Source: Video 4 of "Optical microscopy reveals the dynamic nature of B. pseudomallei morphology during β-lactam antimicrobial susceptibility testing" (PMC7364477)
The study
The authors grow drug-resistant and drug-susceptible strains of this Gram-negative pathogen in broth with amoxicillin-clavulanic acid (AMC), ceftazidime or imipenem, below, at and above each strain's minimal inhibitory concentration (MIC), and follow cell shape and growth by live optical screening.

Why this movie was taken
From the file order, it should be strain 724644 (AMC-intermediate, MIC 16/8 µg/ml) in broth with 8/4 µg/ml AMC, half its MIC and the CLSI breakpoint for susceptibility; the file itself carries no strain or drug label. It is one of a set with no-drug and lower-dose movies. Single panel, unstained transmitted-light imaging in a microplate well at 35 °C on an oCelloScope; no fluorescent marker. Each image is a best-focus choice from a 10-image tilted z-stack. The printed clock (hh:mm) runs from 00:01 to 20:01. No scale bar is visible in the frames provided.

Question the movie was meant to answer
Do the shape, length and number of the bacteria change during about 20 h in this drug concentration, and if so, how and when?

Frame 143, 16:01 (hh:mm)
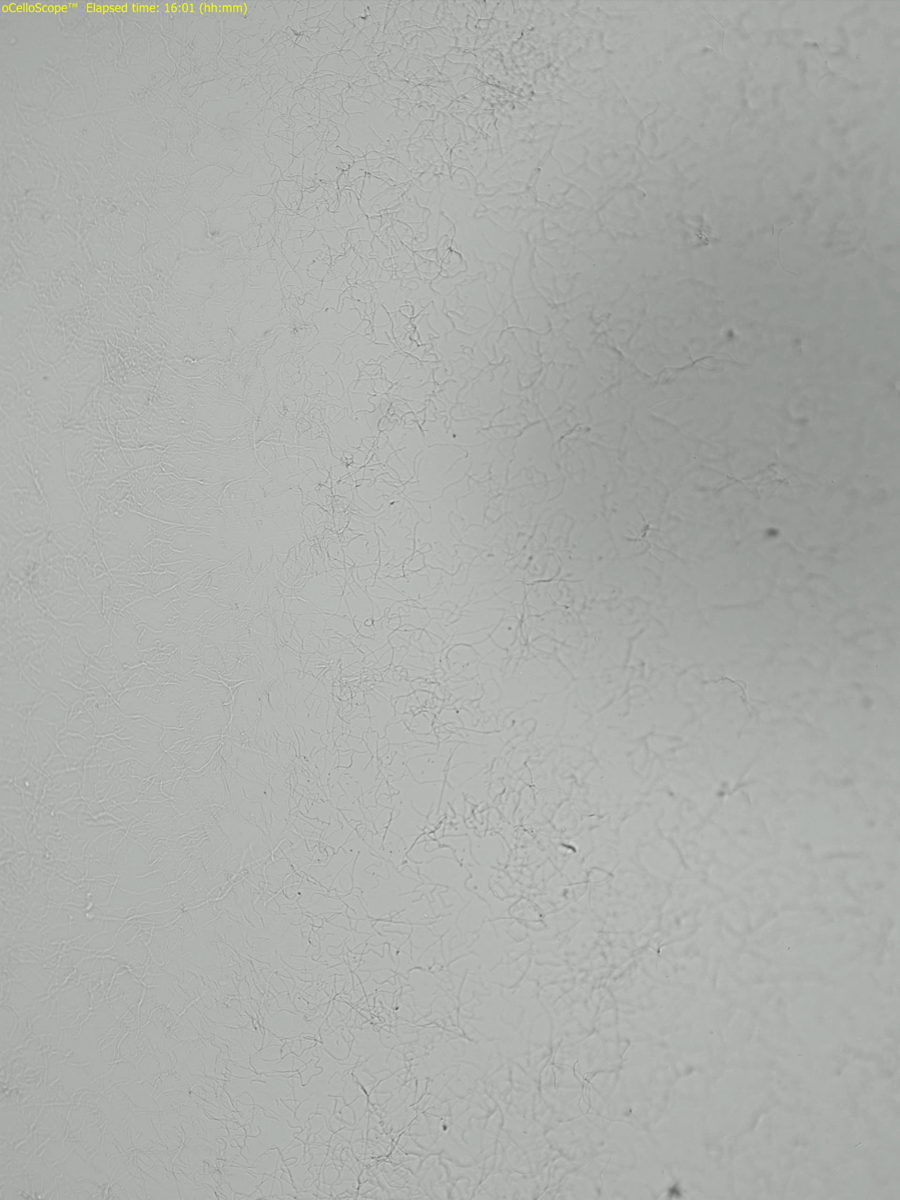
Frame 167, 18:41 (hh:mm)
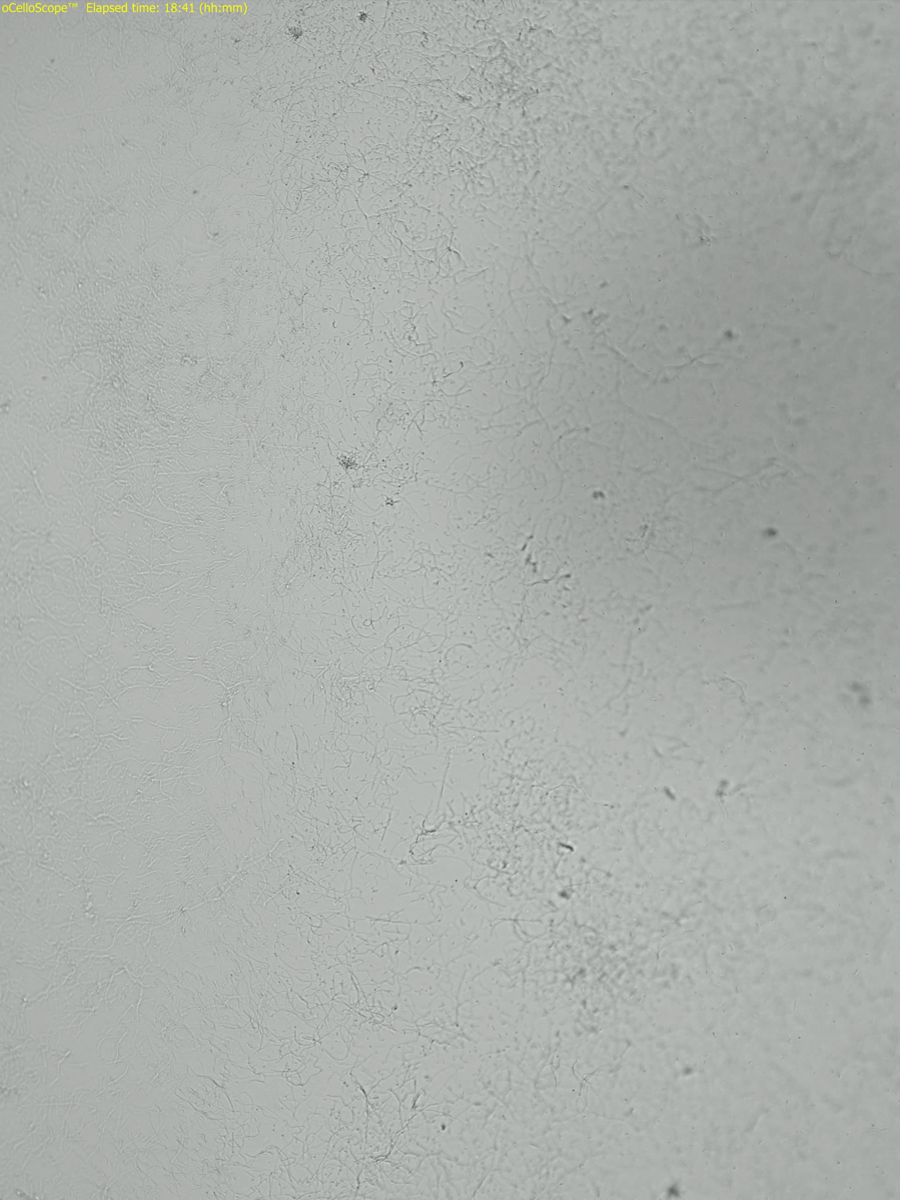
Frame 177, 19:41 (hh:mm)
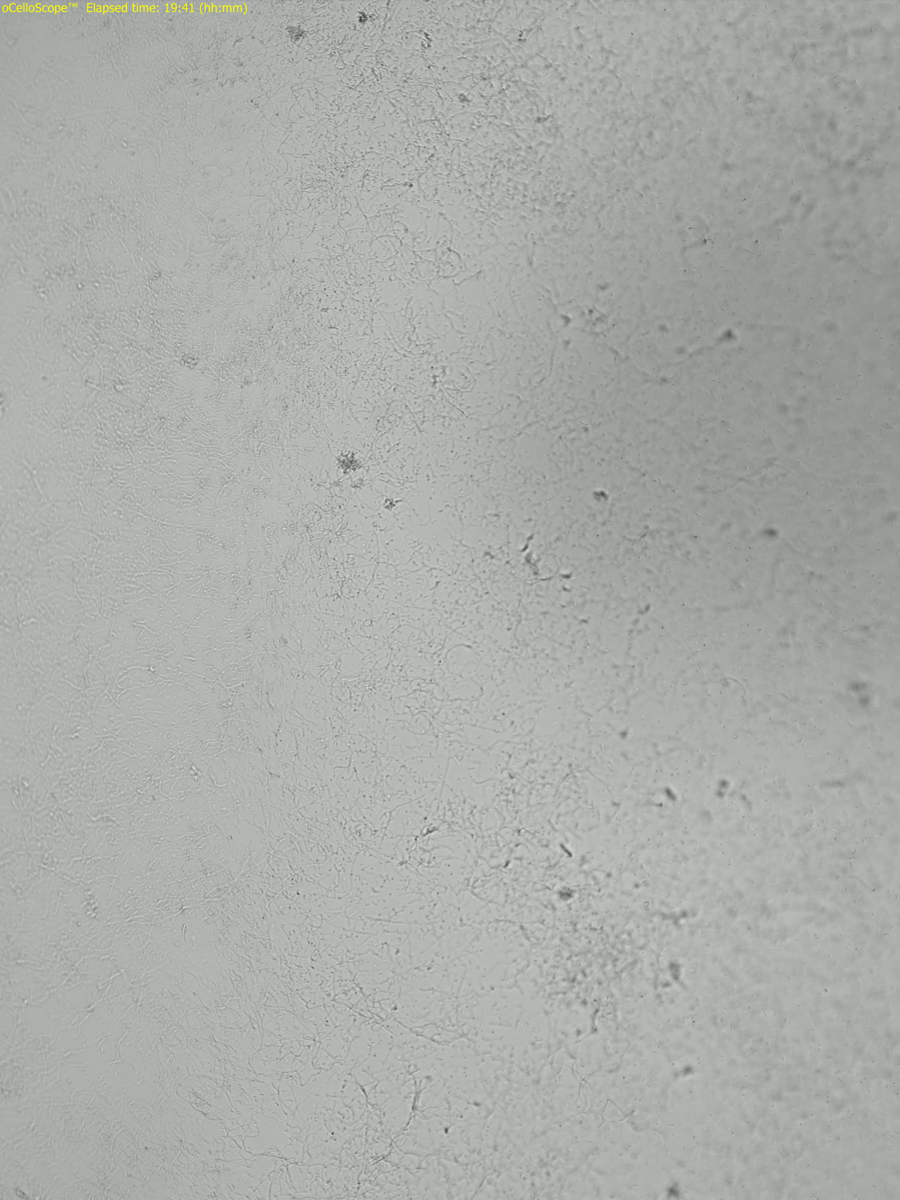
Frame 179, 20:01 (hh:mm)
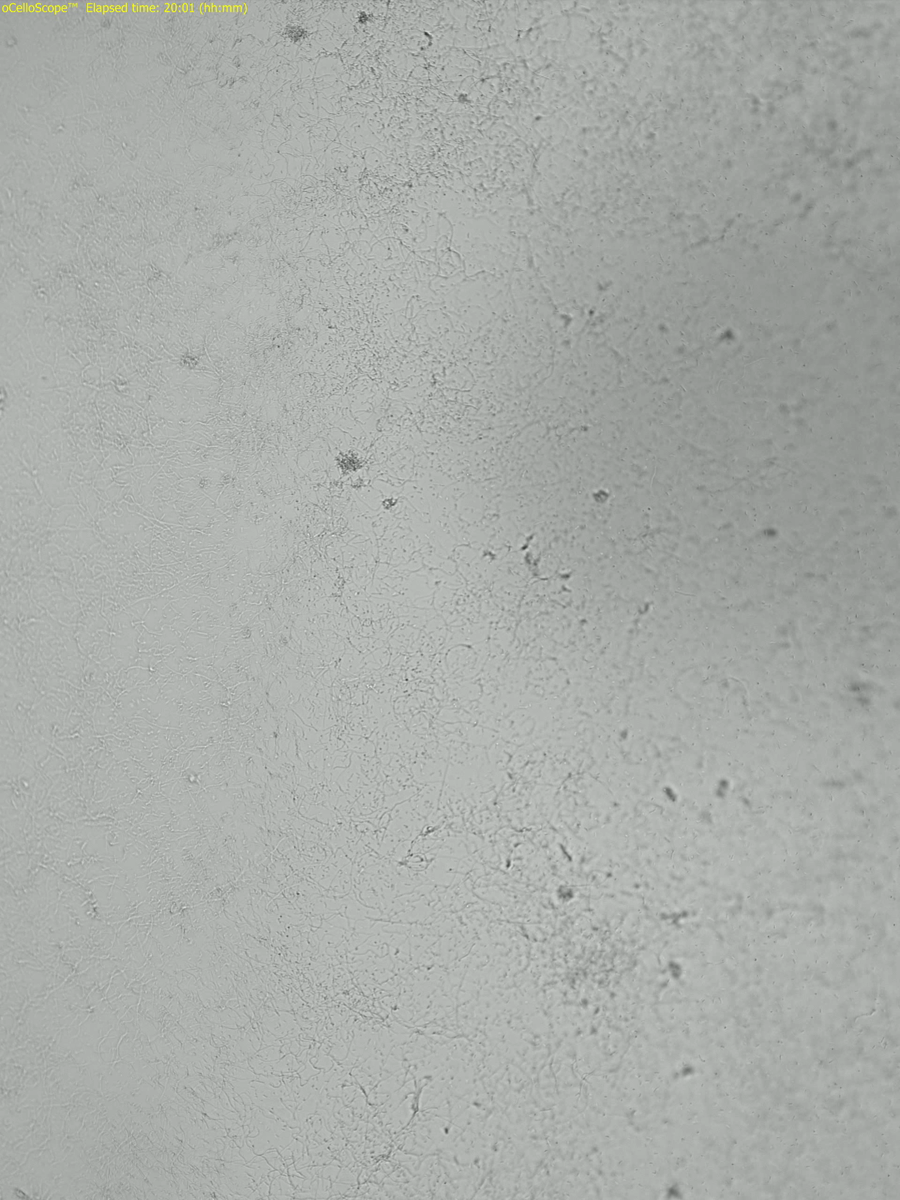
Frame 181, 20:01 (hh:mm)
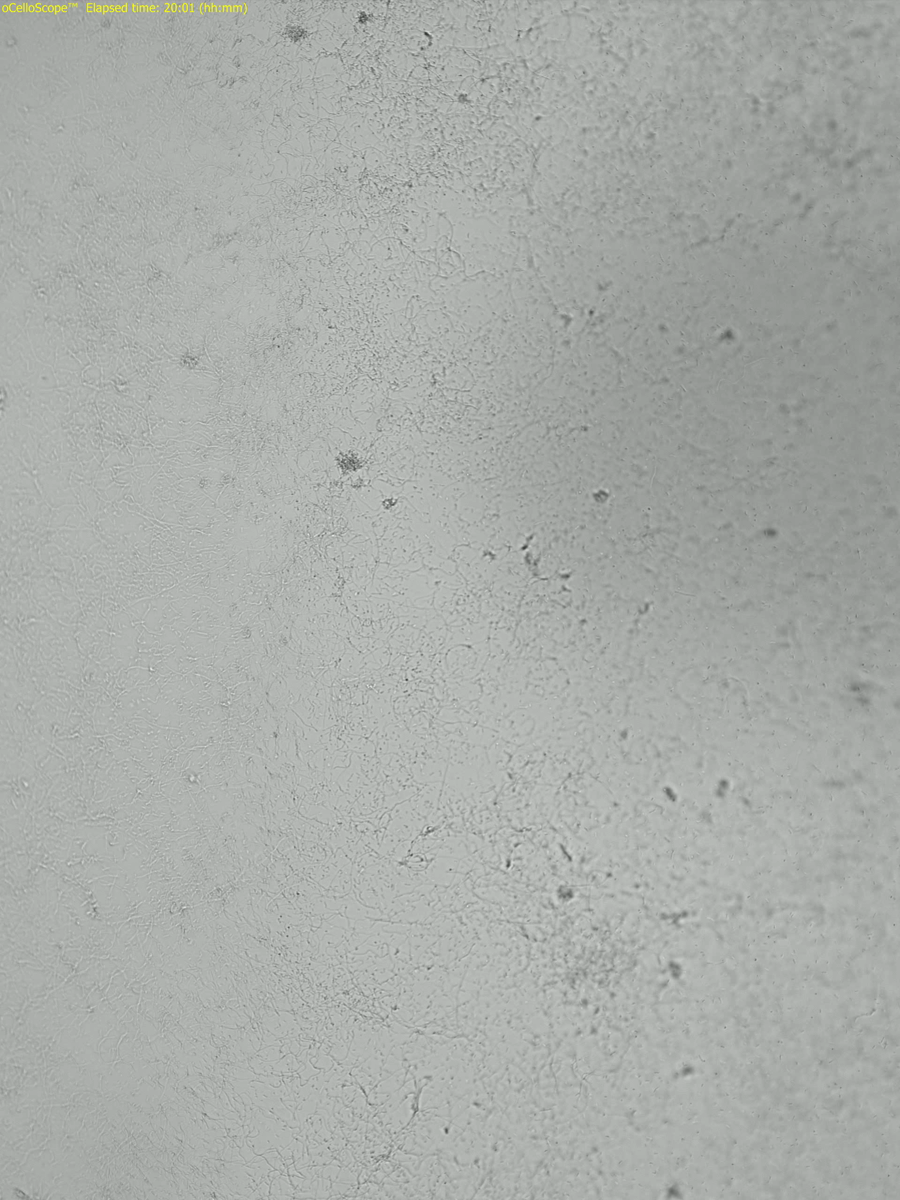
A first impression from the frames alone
Regrowth takes two forms: a fine mesh that turns granular, and compact clumps. Frames: the upper patch starts as a finely crossed tangle (about frames 129-143) and turns granular and diffuse-edged later (about 160-181). Other foci, such as the clump that appears on bare ground near frame 160, look compact and dark from their first appearance. Inference: the first survivors may regrow while septation is still partly blocked, making thin filaments, and switch to short cells as active drug falls; later founders would start dividing at once and stay together. Alternatives are two heritable types (this species is known for colony morphotype variation), or differences in attachment or matrix. The order, mesh first and compact later, is a testable prediction of falling drug.

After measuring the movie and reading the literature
Loose and compact regrowth start over the same hours
When these bacteria, after hours as long threads in a drug, begin growing as short cells again, they form loose patches and tight clumps, and in the one movie that shows this the clumps did not start later than the patches, so the look of a clump is not shown to track falling drug.

What could not be tested comes first: no drug level was measured, no cells were recovered, the z-stack is not available, and only one movie shows this regrowth. Cause therefore stays open. The test that the first reader's order needs, later onset predicting compactness, was run and did not support it.

Late in the movie a field of drug-induced filaments begins to carry short cells again. Two looks are visible. Two patches, upper centre and below the comma debris, go from crossed filaments to a granular texture. Thirteen other sites gain dark compact clumps. Blurring the images keeps both tested clumps solid and fades sharp rods to grain, so clump and mesh differ, though softness may exaggerate the granular look.

In equal windows, clumps start from f121 to f166, median f142. Tiles of the upper mesh start from f127, median f154, and four of thirteen never pass; comma-mesh tiles start from f148, median f161.5. Eight of thirteen clumps precede the first comma tile. I do not claim that clumps are earlier, because they were picked for final darkness and contrast rises faster in dark objects. Against my reading, a larger-window measure puts the edge of the upper mesh at f124, before twelve of thirteen clumps. With only two meshes, the safe statement is that starts overlap and no mesh-to-clump delay is found.

The first reader was mostly right that clumps look compact from the start: about six of eight viewed closely. The named example is the exception. It began among filaments by f116-119, was an open lattice at f128-140 and became solid after f149.

The presumed no-drug and quarter-MIC movies also contain dark bodies, and the paper reports aggregation of this strain without drug. An ordinary reading, inferred, is that short-cell growth returns in patches and progeny either cling or spread. Heritable types are not excluded.

The source reports the change from filaments to non-elongated replication here, at about 18 h, with labels in Fig. 2; all four figures and both supplementary figures were opened. None compares textures. Eleven of thirteen clumps pass threshold before 18 h, although the paper may mean bulk growth. The nearest opened outside paper, PMC4367913, shows the same switch in E. coli. Searches were limited.

Verdict: two textures seen, time order unsupported, cause untested, low interest.

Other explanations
1. Texture set by falling drug (mesh first, compact later), about 7%. For: upper mesh edge at f124 precedes 12 of 13 clumps in the large-window measure, and its segments shorten. Against: same-size windows give clumps no later than either mesh; 8 of 13 clumps precede the second mesh; only 2 meshes, so low power.
2. Two heritable types, about 8%. For: about 6 of 8 clumps compact from first sight; morphotypes known in this species (abstracts). Against: one intermediate clump. Needs cells recovered from both kinds; cannot be run.
3. Focus or height alone, about 7%. For: blur makes rods look grainy. Against: clumps stay solid under blur (2 of 2) and in the soft zone. Needs the original z-stack; cannot be run.
4. Settled debris or drifting aggregates, about 3% as a general cause. For: (600,495) appears abruptly by f166, and (861,694) is a blurred blob. Against: four viewed clumps enlarge in place over many acquisitions.

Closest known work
Nearest opened: PMC4367913, ESBL E. coli in cefotaxime on an oCelloScope: filaments first, then normal-sized cells, which its authors speculate follows enzyme breakdown of the drug. Same switch; different species and drug; no focus textures in the passages read.
PMC7364477 (source, opened): same strain, same switch, and drug-free aggregation.
PMC9899790 (passages opened): review of B. pseudomallei biofilm, with attached microcolonies then dispersal; general background for both textures, no drug regrowth.
PMC3014917 (opened for keywords, no match; abstract): isogenic colony morphotypes; a lead only.
Left as new: a small description of two coexisting regrowth textures and their overlapping start times in one movie.

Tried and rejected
Unequal windows for mesh and clump, replaced by same-size tiles. Darkness threshold onset: strict, gave later clump onsets (f135-166), and it cannot score meshes. Frame-to-frame correlation: noisy, output cut. Blob score: weak contrast with controls. Gain 2 views: saturated. Withdrawn from my first draft: 'earliest clear focus is a clump' (tie within error), and the general denial of 'compact from first appearance' (fails in 1 of 8 only). Also withdrawn: 'clumping needs no drug' as proven for these regrowth clumps.

